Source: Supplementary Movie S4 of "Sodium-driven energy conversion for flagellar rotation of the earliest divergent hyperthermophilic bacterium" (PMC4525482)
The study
The authors examine the flagella and swimming of A. aeolicus, and put its stator proteins, MotA and MotB (the membrane units that use ion flow to generate torque in the motor), into E. coli lacking its own motA and motB, to test their function there.

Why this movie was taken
It belongs to the tethered cell assay, in which a flagellar filament is attached to a cover glass so that the activity of a single motor can be read from the cell body. The E. coli cells express A. aeolicus MotA with the point mutation A225D, and MotB2-AE, a hybrid with the N-terminal and membrane part of A. aeolicus MotB2 and the periplasmic part of E. coli MotB. Single panel, dark-field microscopy, CCD camera: cells are bright on a dark background, with no fluorescent marker. The NaCl concentration, temperature, frame interval and scale for this movie are not stated.

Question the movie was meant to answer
Do the tethered cell bodies move, in what way, and how many of the cells in the field do so?

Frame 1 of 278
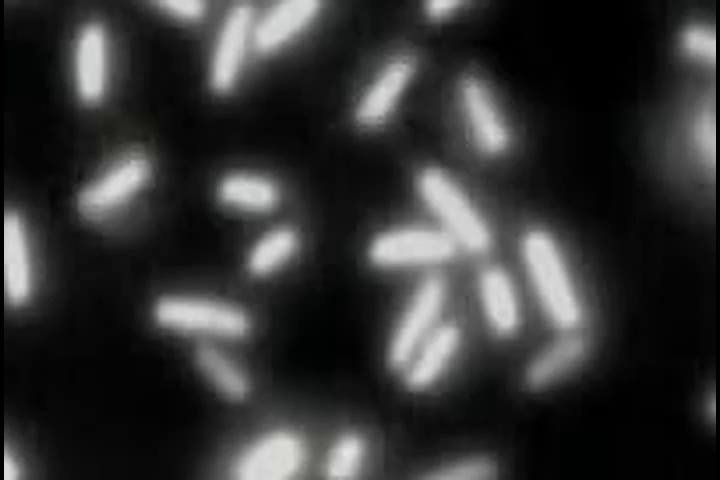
Each rod here is an E. coli cell, ideally held to the glass by one flagellar filament, so that its own motor must turn the body. In E. coli, stator units of MotA and MotB surround the rotor. Ions flowing through them drive shape changes in MotA that push on the rotor protein FliG, while MotB's periplasmic part anchors the unit to peptidoglycan. With the filament fixed, that torque swings the cell around its attachment point, and a rotor switch reverses the swing.

These cells lack native stators, so sustained rotation would mean that A. aeolicus MotA(A225D) and the MotB2 hybrid can drive an E. coli rotor. The hybrid's E. coli periplasmic part presumably lets it anchor to the host wall.

Roughly two dozen cells are in view, at mixed angles. Most lie flat and sharply imaged, while a few are dimmer or hazy, probably tilted or above the focal plane. Some stand clear of their neighbours, but those in the central cluster touch or nearly touch, which could obstruct rotation. One rod above the cluster is crisp at one end and diffuse at the other, as a tilted or swinging body would be. A single frame cannot separate these, nor show which motors are working.

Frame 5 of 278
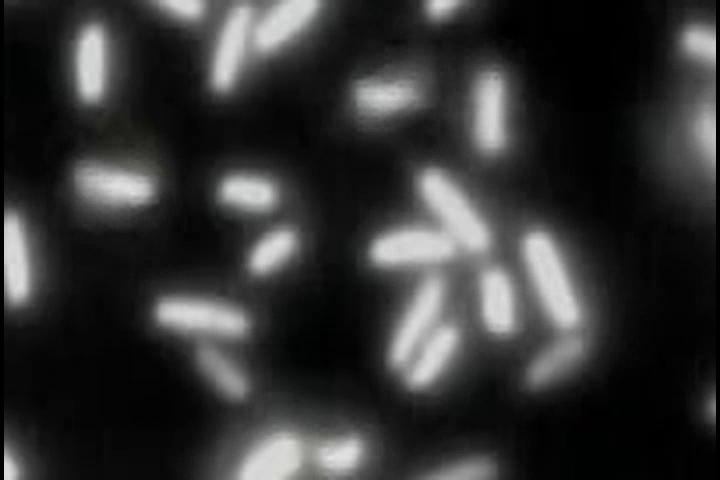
Four isolated cells are now turning, so their motors are probably generating torque through the A. aeolicus-derived stators. The two rods above the central cluster, the rod at the left and the short one at the lower edge all swing clockwise in the image, through roughly 25 to 50 degrees, while staying in place as if tethered. The first of these blurs as it turns, consistent with motion during the exposure. All cells hold still at first and then move together, which probably reflects repeated movie frames rather than a shared motor pause.

The shared direction favours driven rotation over random Brownian swinging, though these are still short arcs. If the view is unmirrored and through the glass, clockwise body rotation would mean counterclockwise motors, the E. coli default without switching.

A short cell in the cluster tilts slightly the same way, by about 10 degrees. Most others stay fixed; they may lack working stators or be stuck to the glass.

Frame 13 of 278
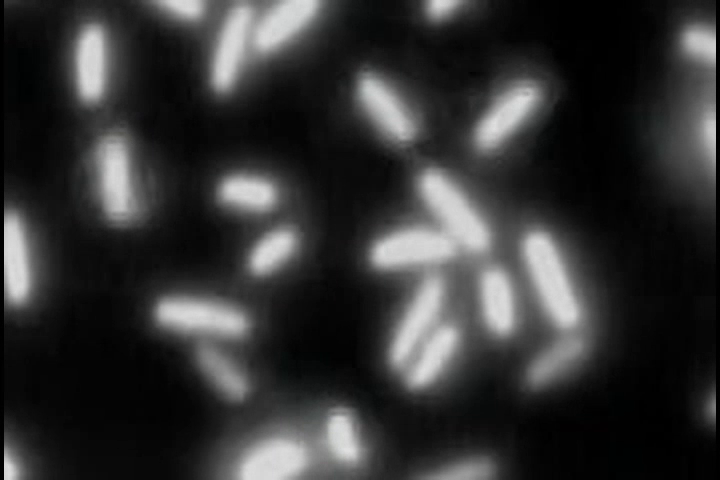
The same four tethered cells keep turning clockwise in the image without reversing, which strengthens the case that their hybrid stators are delivering torque. The left rod and the short cell at the lower edge sweep roughly 70 to 95 degrees, and the two rods above the cluster about 45 to 55 degrees.

Their speeds vary independently: of that pair, the left one slows while its neighbour speeds up. Shared flow or stage drift should not do this, so each cell is probably driven by its own motor. Uneven speed could reflect few engaged stator units, changing drag near the glass or Brownian jostling; these short arcs cannot tell which.

The left rod turns about its middle, whereas the right rod of the pair swings mainly about its lower end. E. coli carries flagella all around its body, so the tether can sit at either place.

The other cells hold their angles. The short cluster cell's earlier tilt does not develop into a turn, so it is probably obstructed or stuck rather than rotating.

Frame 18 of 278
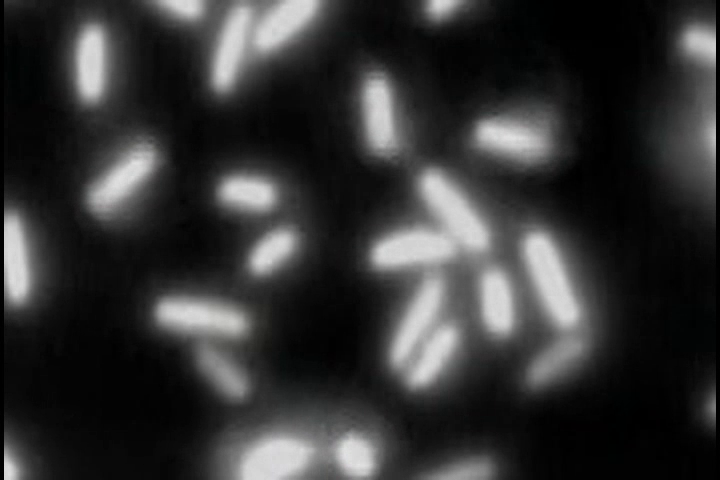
The same four tethered motors keep driving their cell bodies clockwise in the image, with no reversal. The short cell at the lower edge turns farthest, well over 90 degrees, and looks almost round as it turns, so its body is probably tilted away from the glass. The left rod and the right rod of the pair each sweep roughly 50 to 60 degrees, while that rod's left neighbour manages only about 30 to 35.

The right rod pivots near one end, about two-thirds of the way from its middle to its pole; that end stays sharp while the free end smears into a fan. By simple geometry, such an off-centre pivot roughly doubles the drag on a rod turned about its middle, yet the right rod matches the left rod over this short arc. Its motor may therefore be producing more torque. In native E. coli motors at such high loads, torque rises with the number of engaged stators, so differing numbers of hybrid units could explain this, though cell height above the glass also matters.

The remaining cells keep their angles.

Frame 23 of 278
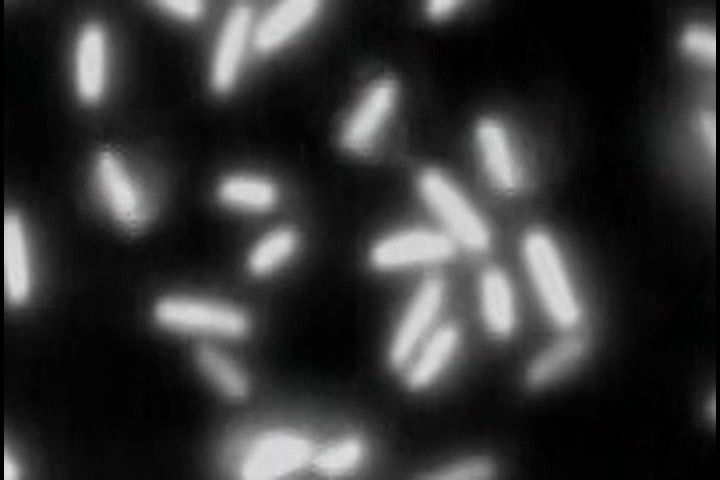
The four motors keep turning their cell bodies clockwise in the image, still with no reversal. The left rod sweeps about 105 degrees and the short lower-edge cell about 100, against roughly 60 for the right rod of the pair and 40 for its left neighbour.

The left rod only matched the right rod over the last interval and now nearly doubles it, while the pair keeps roughly its earlier ratio, so uneven frame timing cannot explain the change. The image appears slightly stretched in its upright direction, which exaggerates turning through crosswise angles but probably accounts for only part of the jump. The left rod may also meet less drag at this angle, or its motor may have gained a hybrid stator unit; so short an arc cannot tell. The right rod still pivots near one end, so it probably still works against more drag despite turning more slowly.

The short cell lengthens again as it turns toward its neighbour, which supports a tilted body swinging round; its near-contact has not stopped it.

A hazy cell at the right edge changes shape and may be a fifth rotor, but it is cut off. The rest stay fixed.

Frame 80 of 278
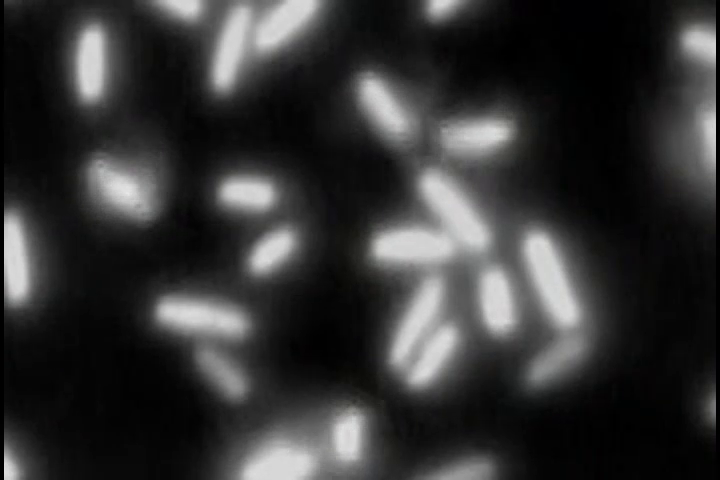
The four tethered motors are still working many frames later, now carrying their cell bodies through repeated whole revolutions rather than arcs. That makes Brownian swinging an unlikely explanation and supports continuous torque from the hybrid stators. Since frame 23 the right rod of the pair has made about two and a quarter clockwise turns in the image, its middle circling a fixed point near one end, as a tethered body should. Its left neighbour has made about two and three-quarters and the left rod nearly four. The short lower-edge cell is the fastest, circling clockwise just over five times. None of the four reverses.

This ranking follows the drag expected from each body: least for the short cell, more for the left rod turned about its middle, and most for the pair, which pivot off-centre. Similar torque in each motor could therefore give these different speeds, with no need for different numbers of stator units.

The right rod slows by about a third as its inner end passes the cluster, without stalling, so nearby cells probably add drag.

Most other cells hold their angles, leaving four clear rotors among roughly two dozen cells.

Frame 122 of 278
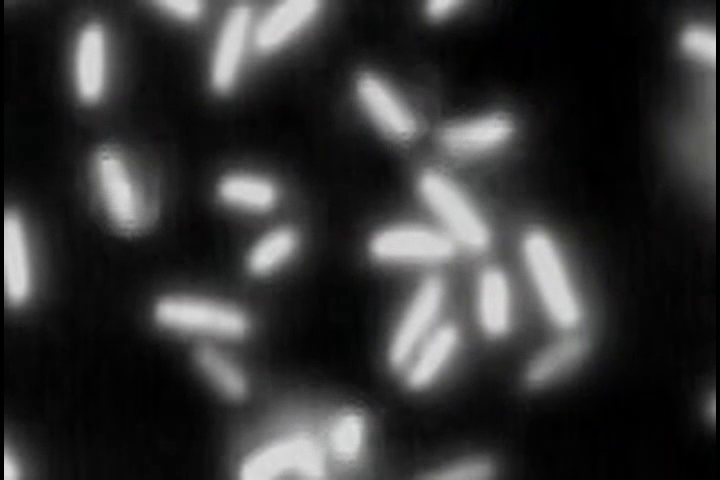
The hybrid motors sustain steady one-way rotation. Both rods of the pair make about one clockwise turn in the last 20 or so frames, the left rod makes about one and a half and the short lower-edge cell about two, with no reversal in any of them.

Since frame 80 the pair has turned at nearly equal average rates, about two turns each, so neither motor holds a lasting lead here. The right rod again slows by about a third as its inner end sweeps past the cluster, while its neighbour does not slow then. Added drag or brief contact could explain this without any stator change.

Two cluster cells rock by up to about 15 degrees and largely swing back, as thermally jostled, loosely held or blocked bodies would, but neither goes round. The hazy body at the right edge brightens and then fades without a regular turn. Another hazy body brightens over the short rotor's neighbour and spreads toward the rotor. It is probably an out-of-focus cell drifting above the glass rather than the neighbour tilting. Neither can be counted as a rotor.

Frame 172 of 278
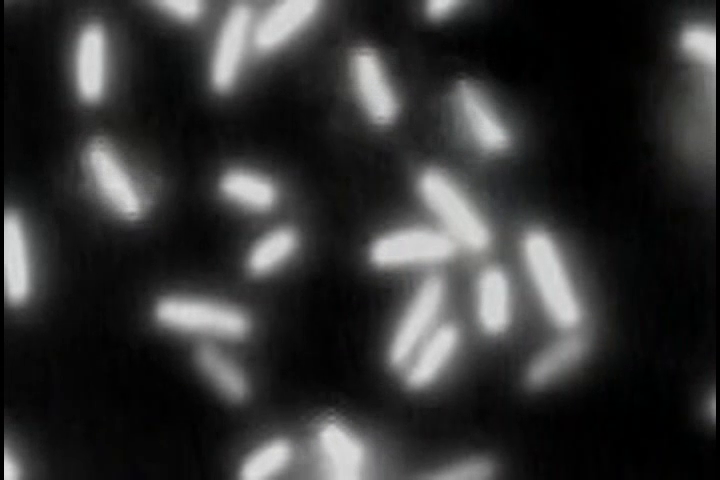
The hybrid motors keep turning clockwise in the image, with no visible reversal, so they are still delivering torque. The right rod of the pair completes about one turn in the last 23 frames, its left neighbour slightly more, the left rod about one and two-thirds and the short lower-edge cell a little over two.

The right rod again slows to roughly half its average or less while its inner end passes the cluster, almost halting for a frame near frame 140, then recovers as it clears. Slowing in the same sector supports added drag or light contact over stator loss, since units leaving or rejoining should not track body angle. Its motor evidently has enough torque to get past.

The hazy body at the right edge brightens and fades again; rotation there remains unproven. The haze beside the short rotor drifts across it and thins out, leaving a sharply imaged neighbour that holds its angle, so an out-of-focus cell probably passed over both.

The isolated short cell between the left rod and the cluster begins to shift, wavering clockwise by about 10 degrees. A loosely stuck body could do this without a working motor. Most others stay fixed.

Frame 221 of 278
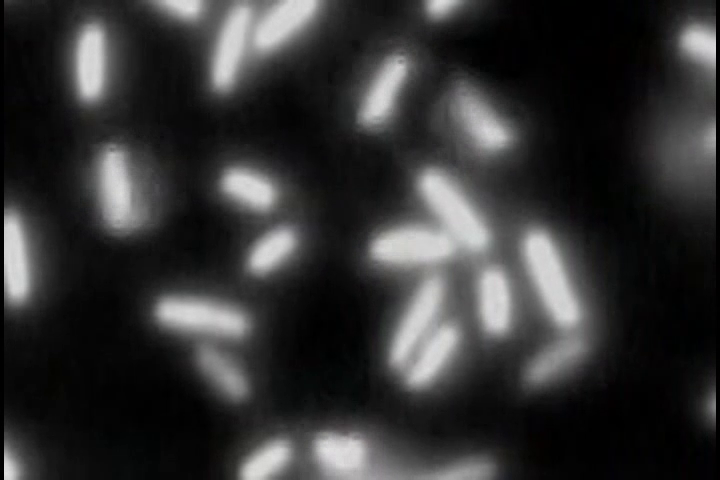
The hybrid motors show no clear sign of running down. In the last 23 frames the left rod makes about one and two-thirds turns, the pair's left rod about one, the right rod slightly less and the short lower-edge cell a little over two, all clockwise in the image without visible reversal. Since frame 172 the left rod and the short cell have kept their earlier rates, while the pair has slowed by roughly 10 to 15 percent. Ion supply, which all cells share, has therefore probably not fallen; local drag or stator exchange could explain the pair.

The right rod again slows as its inner end passes the cluster. Near frame 211 it seems to touch the uppermost cluster rod and almost stops for two frames, then speeds up once clear. The cluster rod does not shift, so it is probably stuck firmly to the glass.

The pair's left rod also varies roughly twofold within a turn, quickest as it passes through crosswise orientations, despite touching no neighbour. Body tilt or a bent tether could cause this, so contact may not explain all of the right rod's slowing.

The isolated short cell swings back by about 10 degrees and returns, ending slightly further clockwise. Most others stay fixed, leaving four clear rotors.

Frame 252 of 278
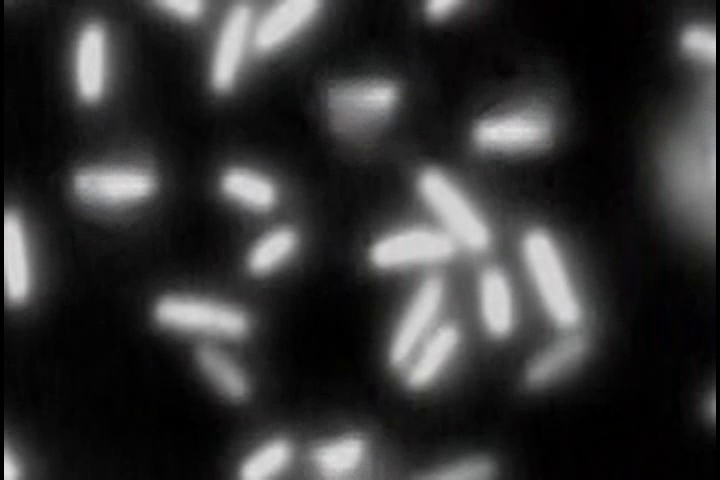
The hybrid motors hold their output: over the last 23 frames the left rod makes about one and three-quarter turns, the pair's left rod about one and a quarter and the right rod about one, all clockwise in the image without visible reversal. Either these rotors are not switching, or reversals are too brief to catch here.

The right rod again drops to about half speed as its inner end meets the uppermost cluster rod, which does not budge, then regains its earlier pace. That repeatability supports local drag over stator loss.

The pair's left rod speeds up through crosswise orientations and slows near upright, twice per turn. A tilted plane of rotation seen obliquely could produce this, so torque need not be fluctuating.

The short lower-edge cell turns fastest, about two clockwise turns, its body circling right, down, left and up in order. A shorter body meets less drag, so this need not mean more stators.

The isolated short cell swings back by several degrees and returns, as a loosely held body would. Nearly all others stay fixed, still leaving four clear rotors.

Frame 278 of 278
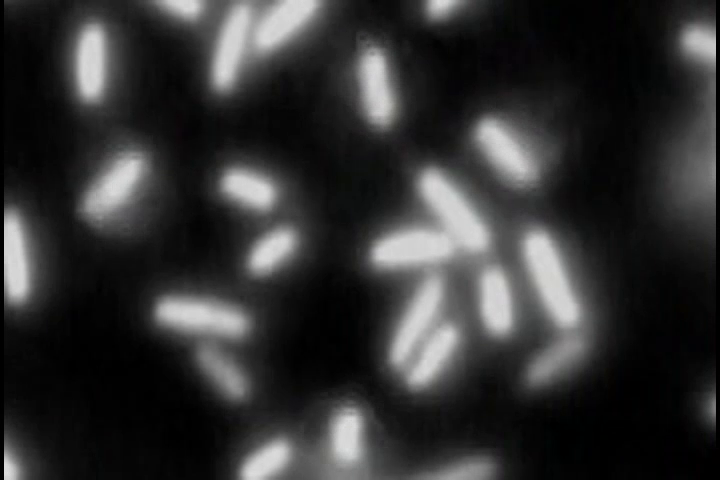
The hybrid motors are still driving their cells when the movie ends, with no sign of running down. Over these last 26 frames the left rod makes nearly two turns, the pair's left rod about one and a quarter, the right rod just over one and the short lower-edge cell nearly two and a half. These are close to their earlier per-frame rates and again clockwise in the image without visible reversal.

The right rod slows most, to roughly half speed or less, as its inner end passes the uppermost cluster rod, and the pair's left rod again slows near upright. Both therefore fit local drag and tilted geometry better than changing stator number. The short lower-edge cell foreshortens and lengthens as it circles, so its body is probably tilted away from the glass.

Four of roughly two dozen cells clearly rotate, so A. aeolicus MotA(A225D) with the MotB2 hybrid evidently can power E. coli motors. The still cells may lack engaged stators or be stuck by more than a filament, so this fraction need not equal the fraction of working motors. Without ion conditions or a stator-free control here, the movie cannot identify the driving ion.

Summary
A stator unit anchored beside the rotor uses ion flow to push on FliG. With the filament fixed to the glass, that torque swings the cell body. Here the MotA(A225D)/MotB2 hybrid units probably drive four E. coli cells throughout (times in frames; the interval is not stated). They start as clockwise arcs by frame 5 and become whole revolutions by frame 80.

Over the movie the short lower-edge cell makes about 25 turns, the left rod 19, the pair's left rod 13 and its right rod about 11 and a half, all clockwise in the image and without visible reversal. Early frames repeat, which lengthens the first turns. After that the short cell turns once per 10 to 11 frames, the left rod once per 14, the pair's left rod once per 19 to 23 and the right rod once per 21 to 26. Speed falls with the drag expected from body length and off-centre pivoting, so the motors may be producing similar torque. They do not run down. Most other cells stay fixed.

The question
Yes, some tethered bodies move, by sustained rotation about a fixed point. Four of roughly two dozen cells clearly rotate, all clockwise in the image throughout. Frames 5 to 23 show the directed arcs, and frames 80 to 278 and the kymograph show repeated revolutions, which Brownian swinging would not produce.

The movie answers whether and how cells move clearly. It answers how many only partly, because edge cells are cut off and still cells may be stuck. A later study reports, citing earlier work, that these stators function in the E. coli motor after the A225D and periplasmic-region changes [PMC4987623]. This movie cannot identify the driving ion, and without a stator-free control it supports rather than proves that the hybrid supplies the torque.

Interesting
Four rotors together make nearly 70 turns without visible reversal. Their motors may be locked counterclockwise, if the view is unmirrored and through the glass, or may reverse too briefly to see. I am confident of the persistence, not the cause. Checking the host's chemotaxis genotype, faster imaging and adding repellent or active CheY would test this.

The right rod slows on every full turn after the first as its inner end passes the cluster, nearly stopping near frames 140 and 211. The angle-locked slowing is probably contact or wall drag (moderately sure). Its speed away from the cluster also drifts by up to about 20% between turns; stator exchange is one possible cause (a guess). Tracking isolated cells for stepwise speed changes, with labelled stators, would separate them.

The isolated short cell between the left rod and the cluster pivots clockwise by roughly 15 to 20 degrees between frames 80 and 221, swinging back partway near frames 187 and 240 before returning. This back-and-forth fits a loosely stuck body nudged thermally better than a driven motor. The pivot is clear, the cause unknown. Stator-free cells and an ionophore would show whether such pivots need a motor.

